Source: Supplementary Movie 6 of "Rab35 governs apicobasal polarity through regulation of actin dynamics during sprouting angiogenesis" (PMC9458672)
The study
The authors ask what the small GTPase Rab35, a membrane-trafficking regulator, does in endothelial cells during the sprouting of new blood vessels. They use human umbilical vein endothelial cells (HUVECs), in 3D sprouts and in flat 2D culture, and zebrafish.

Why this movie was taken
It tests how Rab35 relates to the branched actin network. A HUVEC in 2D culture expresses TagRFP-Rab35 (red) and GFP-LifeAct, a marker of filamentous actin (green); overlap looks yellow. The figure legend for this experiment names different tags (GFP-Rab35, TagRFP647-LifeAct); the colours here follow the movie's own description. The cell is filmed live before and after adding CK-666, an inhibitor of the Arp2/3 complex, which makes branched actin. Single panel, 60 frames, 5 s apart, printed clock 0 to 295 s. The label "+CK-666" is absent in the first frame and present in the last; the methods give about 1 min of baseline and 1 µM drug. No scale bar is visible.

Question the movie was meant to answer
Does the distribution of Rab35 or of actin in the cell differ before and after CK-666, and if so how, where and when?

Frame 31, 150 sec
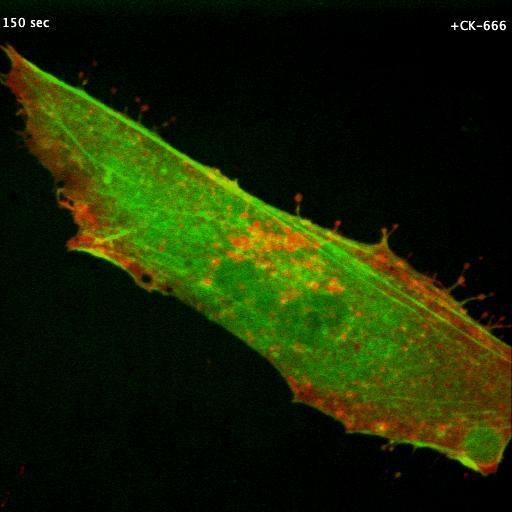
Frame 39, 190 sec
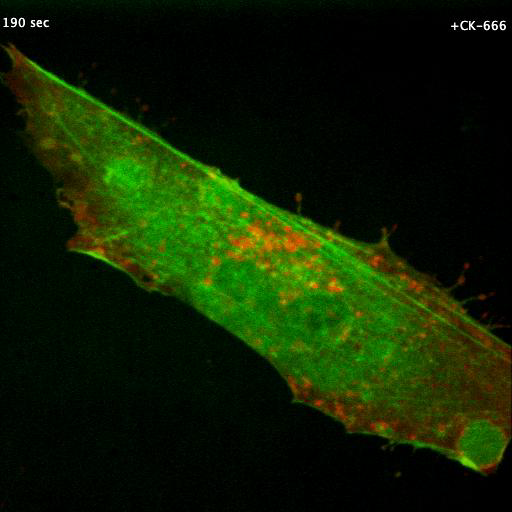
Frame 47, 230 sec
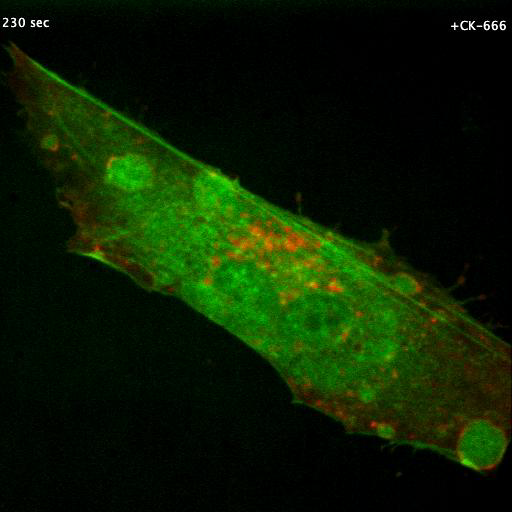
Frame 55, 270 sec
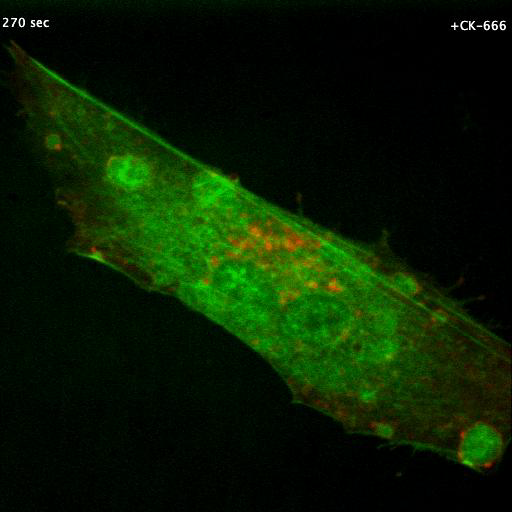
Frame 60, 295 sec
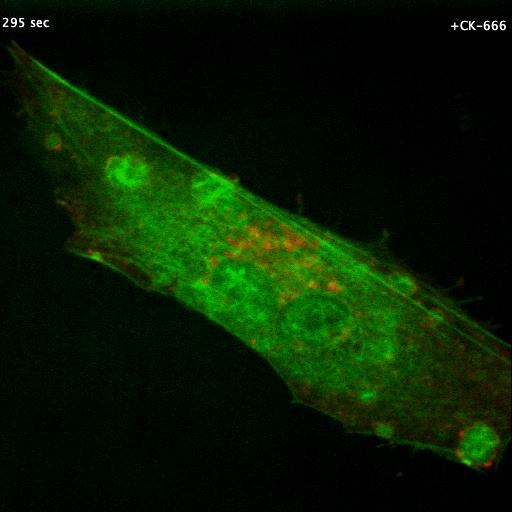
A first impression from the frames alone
Rab35 forms one-sided crescents on LifeAct-filled domes, facing different directions, then breaks into spots. Seen: Rab35 borders several round LifeAct-filled bodies as partial arcs rather than full rims. The arc faces the narrow end on the interior dome, the outer side on the body beside the edge bundle, and the cell side and base on the corner dome. A fixed channel offset cannot give different directions in one frame. On the corner dome the border later separates into discrete spots as the body shrinks. Known: Rab35 acts in endocytic recycling and binds membrane lipids; blebs need membrane recovery when they retract. Inference: Rab35 may mark a neck, fold or retrieval zone on one side of each bleb. Unequal membrane folding or a tilted optical section through a sphere could also produce arcs.

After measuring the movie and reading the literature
Uneven Rab35 rims around bleb-like domes
In one blood-vessel cell treated with an actin-branching blocker, the membrane protein Rab35 outlines three bleb-like bodies unevenly: brighter on one side in two and a complete ring in the third, which ordinary folded or tilted membrane would also give.

The tests that would settle this, a neutral membrane marker and z-stacks, do not exist in the material. What follows concerns three domes in one cell.

After CK-666, round bodies fill with green LifeAct signal and carry little Rab35 inside. They look like blebs, membrane bulges full of cytoplasm, but that is an inference. Two of the three show a brighter Rab35 side. On the interior dome a curved arc appears at frames 44-45 on the narrow-end side, while the green signal there stays flat and the edge moves about 1.5 pixels. It then fades at about the cell's general rate of red loss. On the body beside the edge bundle the outer side is brightest, but Rab35 puncta lay there at frames 33-43, before or as the body became clear. The arcs face different ways in the same frames, so a shifted channel is not the cause, and the authors' separate Rab35 panel shows the interior arc.

The wider claim weakens under measurement. The third dome, at the corner, is enclosed by a complete ring, with all twelve sectors above their surroundings; the interior dome also has a faint complete rim. Random placements in the same cell were as one-sided as the domes often enough that none of nine tests passed five percent. Vesicles produce the same numbers; only the arc's shape distinguishes it. The corner ring does not break into new spots: the three maxima were already there by frames 38-44 and stayed put while the dome shrank about 40 percent. The spots hold or gain as the ring between fades, so Rab35 becomes relatively concentrated, but net gain depends on the reference chosen.

Red signal falls severely throughout, the view jumps at frame 31, probably by refocusing or a pause, and colour is stored coarsely.

The likeliest account is that Rab35 outlines plasma membrane, brighter where membrane is folded, tilted or beside vesicles. Elsewhere a general membrane dye shows bright lines at bleb bases that can fragment, and Arp2/3 inhibition promotes blebbing in epithelial cells. The quick interior arc keeps local recruitment possible, as an unproven minority reading. Three other CK-666 movies showed no comparable domes.

The paper reports only collapse into cytoplasmic puncta; Fig. 6c displays the ring and arc without comment. What is left as new is an uneven Rab35 outline on bleb-like bodies in a single cell.

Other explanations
(a) Selective Rab35 recruitment to a neck, fold or retrieval zone, about 15%. For: quick interior arc without a green change; relative condensation at corner spots. Against: full rims on 2 of 3, one-sidedness within the random range on 3 of 3, no net gain shown, neck position unknown.
(b) Rab35 vesicles or tubules beside or pressed against the domes as the sole cause, about 13%. For: earlier puncta at the side body; random sites are as one-sided. Against: smooth curved arc on the interior dome, also in Fig. 6c.
(c) Misregistration or compression, about 3%. Against: different directions in one frame, arc in the separate published channel. Compression does distort widths.
(d) Macropinosome or vacuole, about 2%. Against: LifeAct-filled interior (inference).

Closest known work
NEAREST OPENED: PMC13213987 (passages read). Same: a bright membrane line at one side (base) of blebs, sometimes fragmenting into vesicle-like bodies. Differs: membrane dye, FBP17, Caveolin-1, Piezo1; no Rab35 or CK-666 in the passages read; base proven by CLEM there, unknown here. Left as new: only that Rab35 can show such a picture in one CK-666-treated HUVEC.
PMC4072770 (passages read). Same: Arp2/3 inhibition increases blebs and weakens membrane-cortex attachment. Differs: MCF10A, no Rab35.
PMC4502309 (abstract only): Rab35 on phagocytic cups, lost from new phagosomes; a partial curved Rab35 membrane, but not a bleb.
PMC7450177 (abstract only): Rab35 is at the plasma membrane via its C-terminal polybasic cluster.
PMC4632591 (abstract only): model of bleb retraction by membrane shrinkage plus cortex remodelling.

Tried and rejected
Single channel offset: rejected. Chroma-block artefact as sole cause: rejected, arc is in the separate published channel. Green bleed-through at the interior arc: rejected, green flat while red rises. True gap in the rim: rejected for corner and interior, undecided for the side body. One-sidedness beyond chance: not shown, 0 of 9 tests below 0.05. Break-up into newly formed or moving spots: rejected. Repeat in Movies 7, 8, 12: none seen. Not relied on: corner masks f31-37, which merged with nearby actin; 2-3 corner sectors at f56-60 where the edge finder jumped inward. The random placements overlap one another and include vesicles, so these fractions are descriptive.

